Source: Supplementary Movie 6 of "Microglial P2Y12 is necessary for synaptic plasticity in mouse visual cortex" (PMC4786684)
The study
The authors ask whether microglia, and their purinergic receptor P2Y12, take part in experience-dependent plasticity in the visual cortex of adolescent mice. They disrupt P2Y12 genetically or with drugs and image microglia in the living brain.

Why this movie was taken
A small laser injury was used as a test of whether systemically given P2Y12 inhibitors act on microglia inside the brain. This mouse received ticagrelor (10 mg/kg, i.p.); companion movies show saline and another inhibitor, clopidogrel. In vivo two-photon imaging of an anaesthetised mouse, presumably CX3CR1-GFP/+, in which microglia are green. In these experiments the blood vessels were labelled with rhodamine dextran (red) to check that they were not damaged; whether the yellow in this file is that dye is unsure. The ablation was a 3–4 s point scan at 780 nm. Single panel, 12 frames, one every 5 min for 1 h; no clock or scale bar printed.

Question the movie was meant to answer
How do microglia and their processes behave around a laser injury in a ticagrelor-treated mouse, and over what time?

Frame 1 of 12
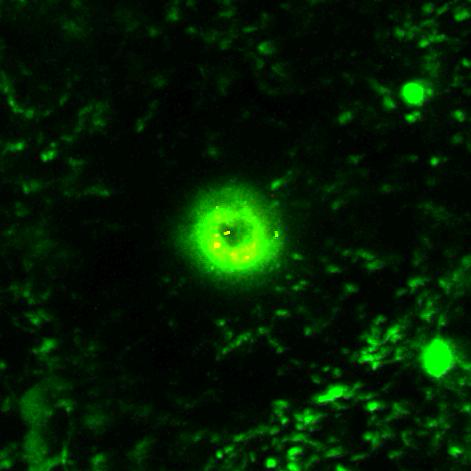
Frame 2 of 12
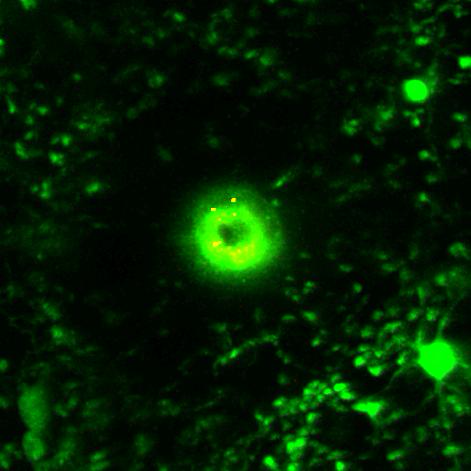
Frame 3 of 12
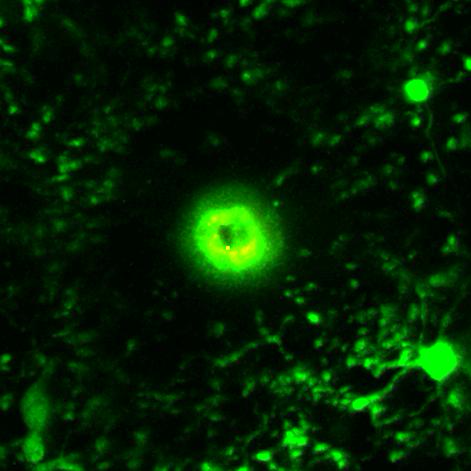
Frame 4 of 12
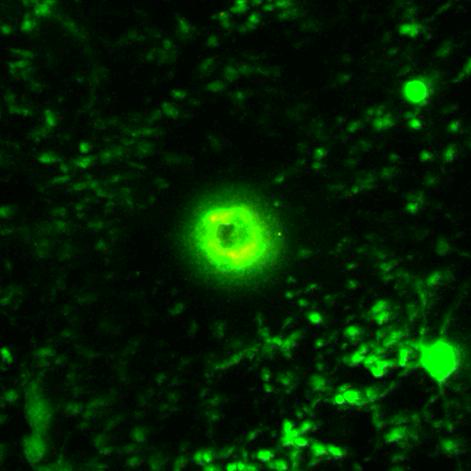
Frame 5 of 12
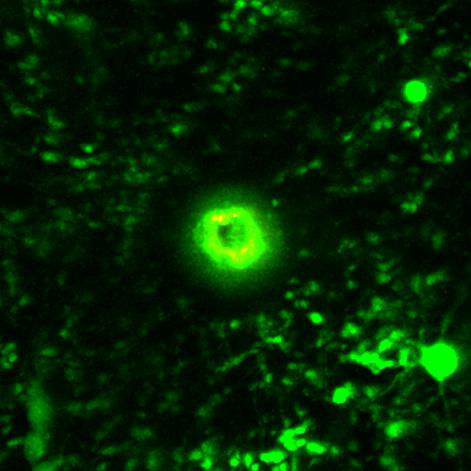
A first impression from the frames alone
The process front stops just outside the lesion's original halo, so the dark gap may be the initial damage footprint exposed as the halo shrinks. Seen: the arc (frames 8-12) and the beads below (frames 6-12) sit at nearly the same distance from the lesion centre, a little beyond the outer edge of the diffuse halo in frame 1. The halo recedes while the arc stays put, so the dark gap is partly opened by the shrinking lesion. Inference: tips may respect a boundary set in the first seconds of injury, such as dead or coagulated tissue or altered extracellular matrix. The standoff would then not require weak P2Y12 guidance. This competes directly with the drug explanation and could change how the movie is read.

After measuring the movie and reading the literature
Microglial ring halts outside a fading lesion glow
In one ticagrelor-treated mouse, microglial process tips piled up in a ring that stopped outside the glowing laser lesion; in the one saline mouse shown, whose first glow was equally large, the tips went inside that outline, so the first glow is not by itself a no-entry border.

What cannot be tested comes first: there is no dead-cell marker, depth stack or second ticagrelor movie, so the cause of the stall described here is open.

After a small laser burn, microglia send processes to the damage and normally close around it. The first reader saw that in the ticagrelor movie they stop early, leaving a dark gap, and proposed that they respect a border laid down at injury and visible as the first halo.

The stall is real in this one mouse. Arc and beads form one front whose densest part sits at 67-69 px from the lesion centre from frame 7 and hardly moves over frames 9-12. Drift is small, and granules transplanted into the gap are detected.

The halo half is weaker. The halo has no edge: its frame 1 radius is 42, 53 or 61 px according to the level chosen. Its shrinkage is largely dimming, since by frame 6 the glow is 0.72-0.81 of its start at every radius from 35 to 56 px; a little real contraction is possible. The gap is also leaky, with sparse granules inside the contour in several sectors by frames 11-12.

Two of two measurable comparison movies cross their frame 1 contour. The saline one is matched in size (51.5 and 42.8 px), and its front ends at 41 px, covering 36-48% of the band just inside the contour against 8-17% here. The clopidogrel front crosses too, round a smaller halo. This meets the refutation test set in advance, but with one animal per condition, and saline's glow drops sharply after frame 1, so equal glow need not be equal damage. The knockout movie was not measured.

One result counts against my own reading of weak convergence: the front was not late. At frame 7 it stood at 69 px and saline's at 71; saline then closed in and this one stopped.

The drug reading is not favoured. The paper plots ticagrelor like saline, n=3 per group. Its measure counts pixels within about 40 um, so if the scale matches Fig. 4b (inferred) this front counts as a response. The stand-off is not mentioned.

The nearest paper opened, PMC7769883, describes a process ring converging on the autofluorescent core. New here is only a stalled, detached ring in one animal. I favour incomplete convergence in this animal or plane (about 50%); a local tissue border remains possible (about 20%).

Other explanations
1. A true local boundary (dead, swollen or coagulated tissue, or altered matrix) wider than the visible ball in this animal. For: circular stationary front; simultaneous arrival with saline and then an abrupt stop. Against: saline crossed at matched glow; leaky here in frames 11-12. Equal glow need not mean equal damage: saline's level-128 radius drops 42.8 to 31.7 px by frame 2, unlike here. Even so, saline crosses its frame 2 level-60 contour (42 px): cover at 36-41 px rises from 0.08 in frame 2 to 0.27-0.40 in frames 9-12. About 20%.
2. Projection or depth: front and widest section of the ball at different depths. No z information; untested. About 15%.
3. Partial ticagrelor action on microglia. For: larger stand-off than saline. Against: the paper's group data (n=3) show ticagrelor like saline, and in the one clopidogrel movie, the drug that worked, processes reach the ball. About 10%.
4. Glare hiding tips: made unlikely by the transplant control. About 5%.
Shared by all movies: tips collect around the ball; whether the bright ball's own rim stops them was not tested.

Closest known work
Nearest, opened: PMC7769883 (passages; cites Sipe et al. 2016). Same: laser ablation, a moving ring of microglial processes, an autofluorescent core, P2Y12 dependence. Different: their ring converges on the core in about 20-30 min; the core is excluded and a 10 um ring next to it is scored. They note disappearing fluorescent debris and early tissue deformation. Left as new: only a ring that stalls, detached, for about 15 min, in one animal. PMC4786684 (source, opened): same movie, stand-off not described. PMC5783715 (opened): the 'clear area' round damage shrinks as processes converge, P2Y12-dependent; no fixed stand-off in the passages read. PMC4634193 (opened): processes surround the lesion. PMC4424843 (opened): bulbous endings spread toward injury. PMC6916289 and PMC13476746: seen only in search results. The 2005 in vivo laser-injury papers are known but were not opened.

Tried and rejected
'The front arrived late and so stalled': rejected, since the frame 7 peaks match saline (69 against 71 px). Centring on the red core: unstable; replaced by circle fits to the green level-128 contour. In saline and clopidogrel late frames that fit is captured by processes, so the centre was held fixed. High-pass cover near the ball is contaminated by lesion texture (saline frame 1: 0.69 at -15 to -10 px and 0.11 at -10 to -5 px), so only rises over frames 1-2 are used. P2Y12 KO: 18 frames against a caption of every 5 min for 1 h, lesion beside a large vessel; not measured. Sector output for the comparison movies was cut off in a check, so only whole-circle values are used there. A check failed (script error).

